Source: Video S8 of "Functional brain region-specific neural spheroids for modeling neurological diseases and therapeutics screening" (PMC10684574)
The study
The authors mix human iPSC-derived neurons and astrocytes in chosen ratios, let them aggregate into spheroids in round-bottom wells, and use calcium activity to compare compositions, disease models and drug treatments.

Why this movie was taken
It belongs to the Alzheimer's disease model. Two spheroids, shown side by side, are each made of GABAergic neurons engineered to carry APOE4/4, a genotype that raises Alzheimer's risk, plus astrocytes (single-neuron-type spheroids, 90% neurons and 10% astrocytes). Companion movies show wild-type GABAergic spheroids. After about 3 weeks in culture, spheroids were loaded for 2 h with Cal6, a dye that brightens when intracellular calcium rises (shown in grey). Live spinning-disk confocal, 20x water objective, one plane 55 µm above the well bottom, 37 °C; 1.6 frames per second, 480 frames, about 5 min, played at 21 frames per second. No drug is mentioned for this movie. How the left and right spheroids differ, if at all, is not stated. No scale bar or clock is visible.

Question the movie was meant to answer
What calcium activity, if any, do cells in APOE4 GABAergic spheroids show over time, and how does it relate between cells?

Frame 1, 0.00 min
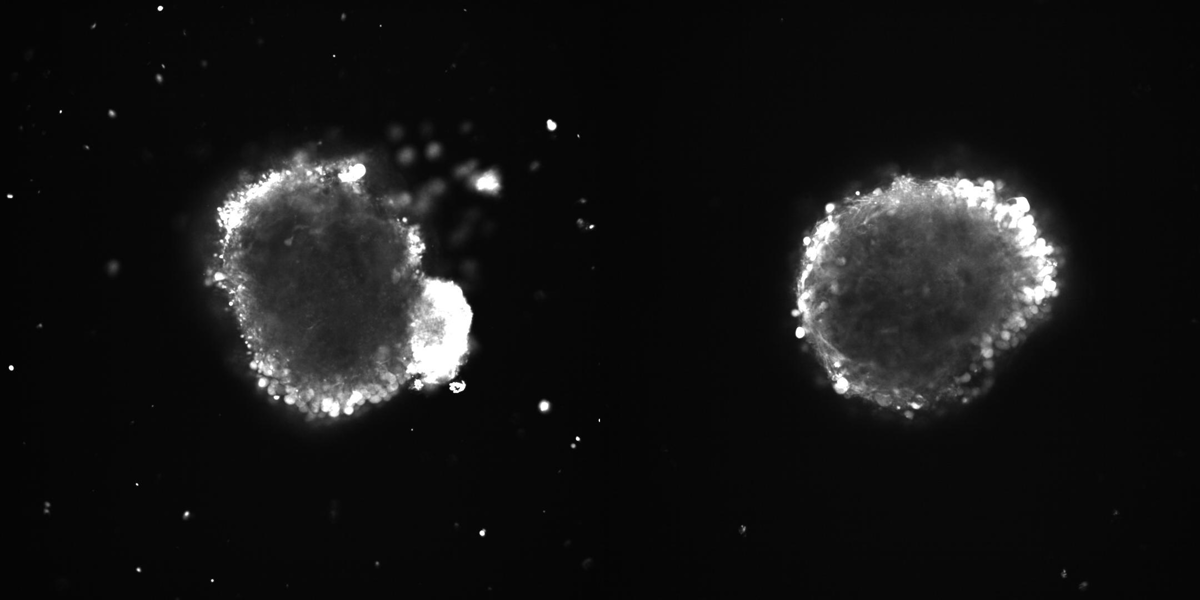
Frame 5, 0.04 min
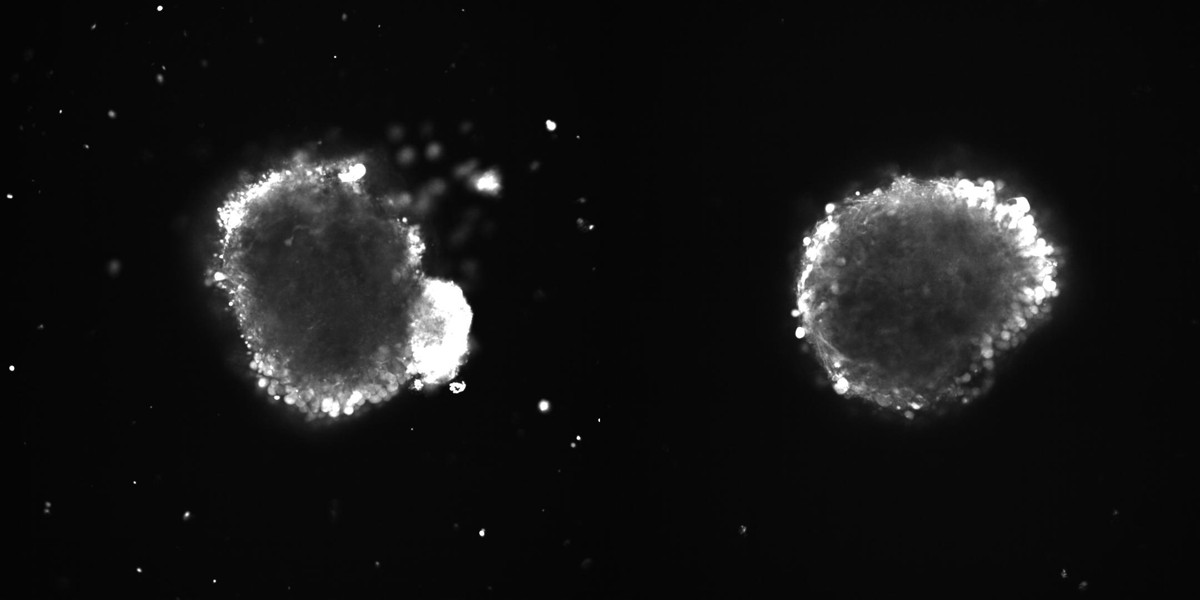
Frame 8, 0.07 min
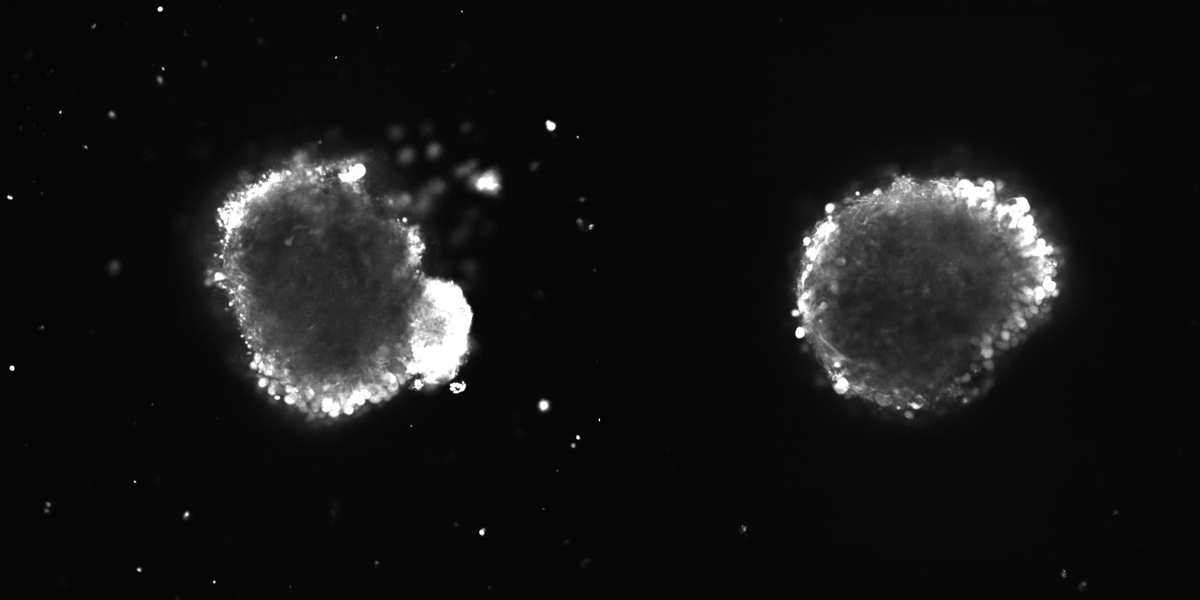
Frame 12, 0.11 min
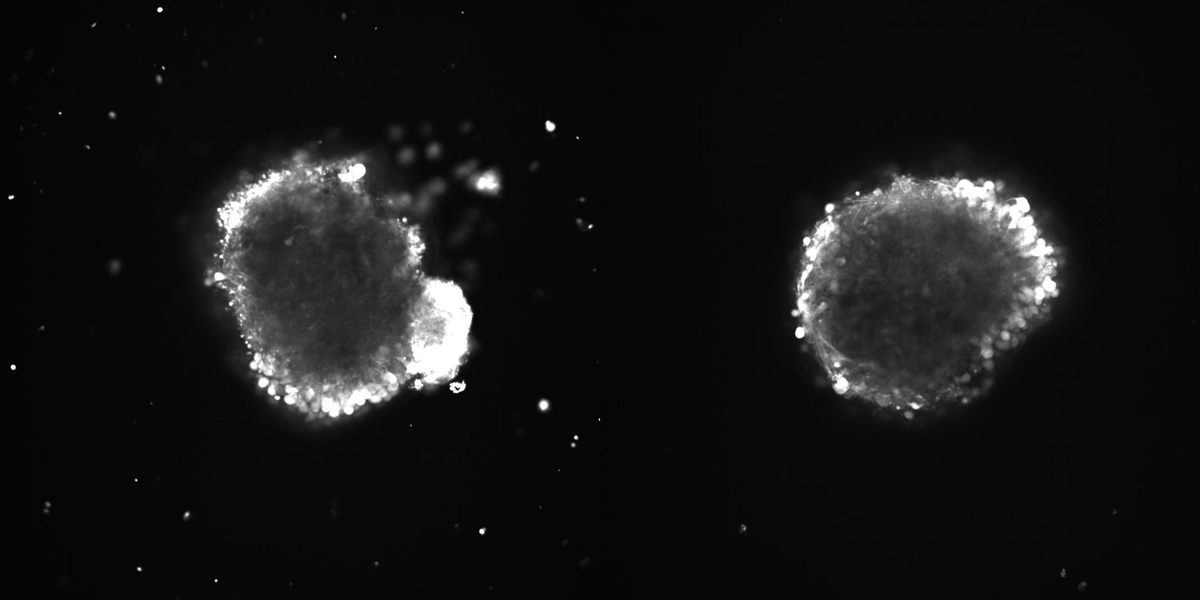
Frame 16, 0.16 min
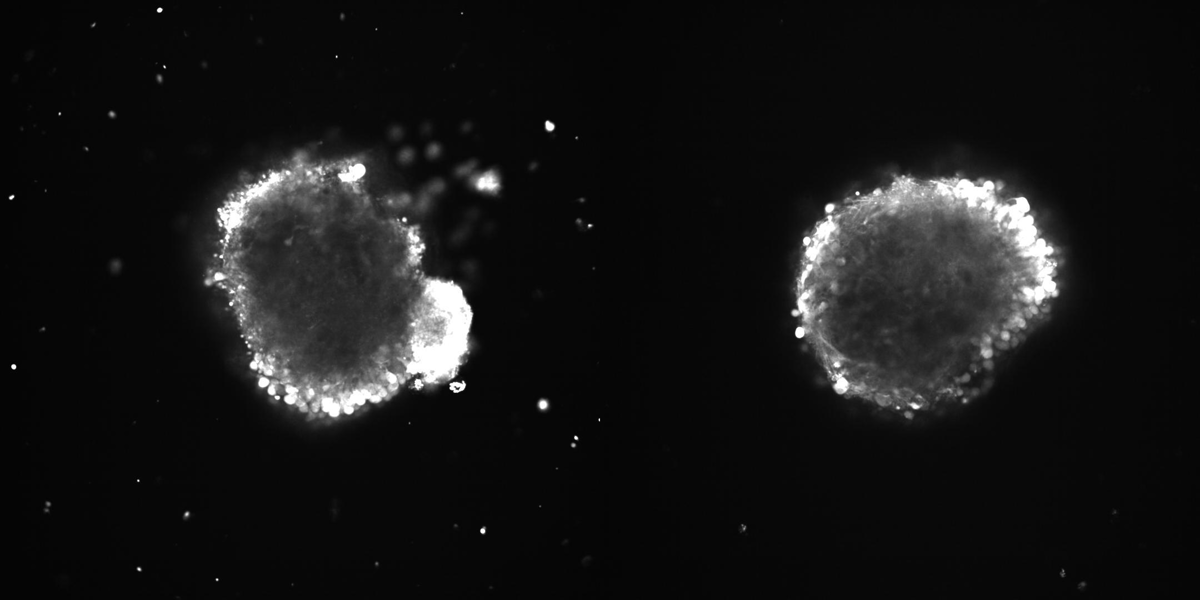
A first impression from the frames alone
A nominally GABAergic tissue bursts rhythmically and in synchrony, with a separate rhythm in each spheroid. In the frames (measurements from the earlier notes), unsaturated tissue rises together about 30 times in the right spheroid and about 24 times in the left. Each rise takes 2-3 s, followed by several seconds of decay, and no front is resolved at 0.6 s per frame. It is established that mature GABA transmission is usually inhibitory, that GABA can depolarise immature neurons, and that gap junctions can synchronise interneurons. It is inference that one of these drives the bursts here, or that a few contaminating excitatory neurons or pacemaker cells do. The wild-type companion also bursts, so the open question is the mechanism and not an APOE4 effect. Light scattered from the rim inflates the apparent synchrony.

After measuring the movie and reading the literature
Weak shared calcium rhythm in "unsynchronised" inhibitory spheroids
In four of four dye-loaded spheroids made mainly of human inhibitory neurons, which the source paper classes as not robustly synchronous, a faint calcium rhythm recurs about every 9-13 seconds and is shared by a minority of resolvable bright spots; its cause was not tested.

What cannot be settled first: no blocker was applied to these spheroids, so the cause of the rhythm is untested, and the APOE4 GCaMP movie is undecided.

The first reader said that both APOE4 GABAergic spheroids pulse about 30 and 24 times. They do: 30 and 24 peaks at median intervals of 9.4 and 12.5 s, well above noise with matched persistence, while empty field stays flat. In-plane motion is negligible, and a textured bulb fixed to the left spheroid barely moves with the rhythm (5-6% of the core's slope), which speaks against lamp or focus. The right spheroid has no such control, and its contrast falls as brightness rises.

"The tissue bursts in synchrony" is too strong. The rhythm is about 3% SD against 7-10% in mixed spheroids, nearly sinusoidal, and strongest in one sector. After subtracting each spot's surroundings, 32 of 173 and 48 of 208 spots follow the population, 12 in each oppose it, and the rest do neither. Participation is stable: 30 of 37 and 44 of 53 spots chosen in the first half still follow in the second. Detrended spot pairs correlate at about 0.33, against 0.86-0.92 in mixed spheroids.

Scattered rim light inflates synchrony but does not explain it all. Outside the tissue the in-phase light is gone within 40 pixels, yet the core keeps it at 80-120 pixels, with fine texture repeated between movie halves.

Both wild-type Cal6 spheroids are rhythmic, one weakly (10 of 39 spots replicate); wild-type GCaMP is noisy. So there is no APOE4 claim. Different left and right periods mean little, because wells were filmed one after another.

The paper's low synchrony score, 0.17-0.2, agrees with the weak correlations here. Its Fig. 4 title, that synchronous oscillations do not occur, goes further than its own Fig. S5a, which plots a small regular ripple in GABA spheroids with and without astrocytes. The flat plate-reader trace for 100% GABA in Fig. 3b counts the other way.

Gap junctions or depolarising GABA are plausible; the nearest paper opened finds early, gap-junction-modulated synchrony in mixed 2D human cultures. Excitatory contaminants are a near-equal rival: 10% dopamine neurons give small regular waves in Fig. 3b. Nine searches found no paper showing this in GABA-only human spheroids. TTX, gabazine, NBQX/APV and a gap-junction blocker would decide.

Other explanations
1. A few contaminating excitatory or pacemaker cells, about 35%, untested. For: the supplement says populations are not 100% pure; sectoral layout; 10% dopamine neurons in 90% GABA give small regular waves in Fig. 3b. Against: little vGluT in Fig. S3 (one uncounted 2D field).
2. Astrocyte waves, about 10%, untested in the movies. Against: Fig. S5a shows a similar ripple in 100% GABA without astrocytes, one representative trace.
3. Scattered rim light as the whole explanation, about 7%. Against: checks. For: the raw correlation shrinks strongly after ring subtraction, and the loose-cell box co-varies. It very likely inflates apparent synchrony.
4. Lamp, focus or vibration, about 3%. Against: bulb slope 0.05 of core and flat field. For: contrast metric; no bulb in the right spheroid.
5. APOE4 effect: not supported; wild type also shows it (2 of 2 in S6), and only 2 spheroids per genotype are seen with Cal6.
6. Separate rhythms left and right: true (lag-0 r -0.05) but trivial, since Methods say wells were recorded one after another.

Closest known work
Nearest: PMC5845705 (opened, passages): human stem-cell networks, synchronous calcium events, bicuculline and carbenoxolone tested. Same: early weak synchrony, heterogeneous cells. Differs: mixed 2D cultures. Left as new: a rhythm of this kind in nominally GABA-only human spheroids.
PMC10684574 (source, opened): plots the wild-type ripple, denies robust synchrony.
PMC7391775 (opened, passages): mixed human organoids, GDP-like events (3.6 per 5 min) reduced by both GABA and glutamate blockers.
PMC12745381 (opened, passages): GABA neurons added to glutamatergic cultures; not GABA-only.
PMC8326976 (opened, passages): rat cultures; more interneurons, less synchrony.
PMC13083800 (opened, passages): mouse interneuron-enriched organoids; not GABA-only.
PMC7581002 (abstract only): synchronous mixed cortical spheroids.

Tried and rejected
Duplicated frames, empty-field flicker and in-plane drift. Focus or lamp, by the still bulb (left only). Scatter as sole cause. Travelling front: poor plane fits in S8; S6 right (R2 0.31) and noisy S7 right (0.37) hint at one. APOE4 specificity. Undetrended correlations (0.62-0.90) discarded as bleaching-driven. S7 GCaMP gave mask-dependent results and is not counted.

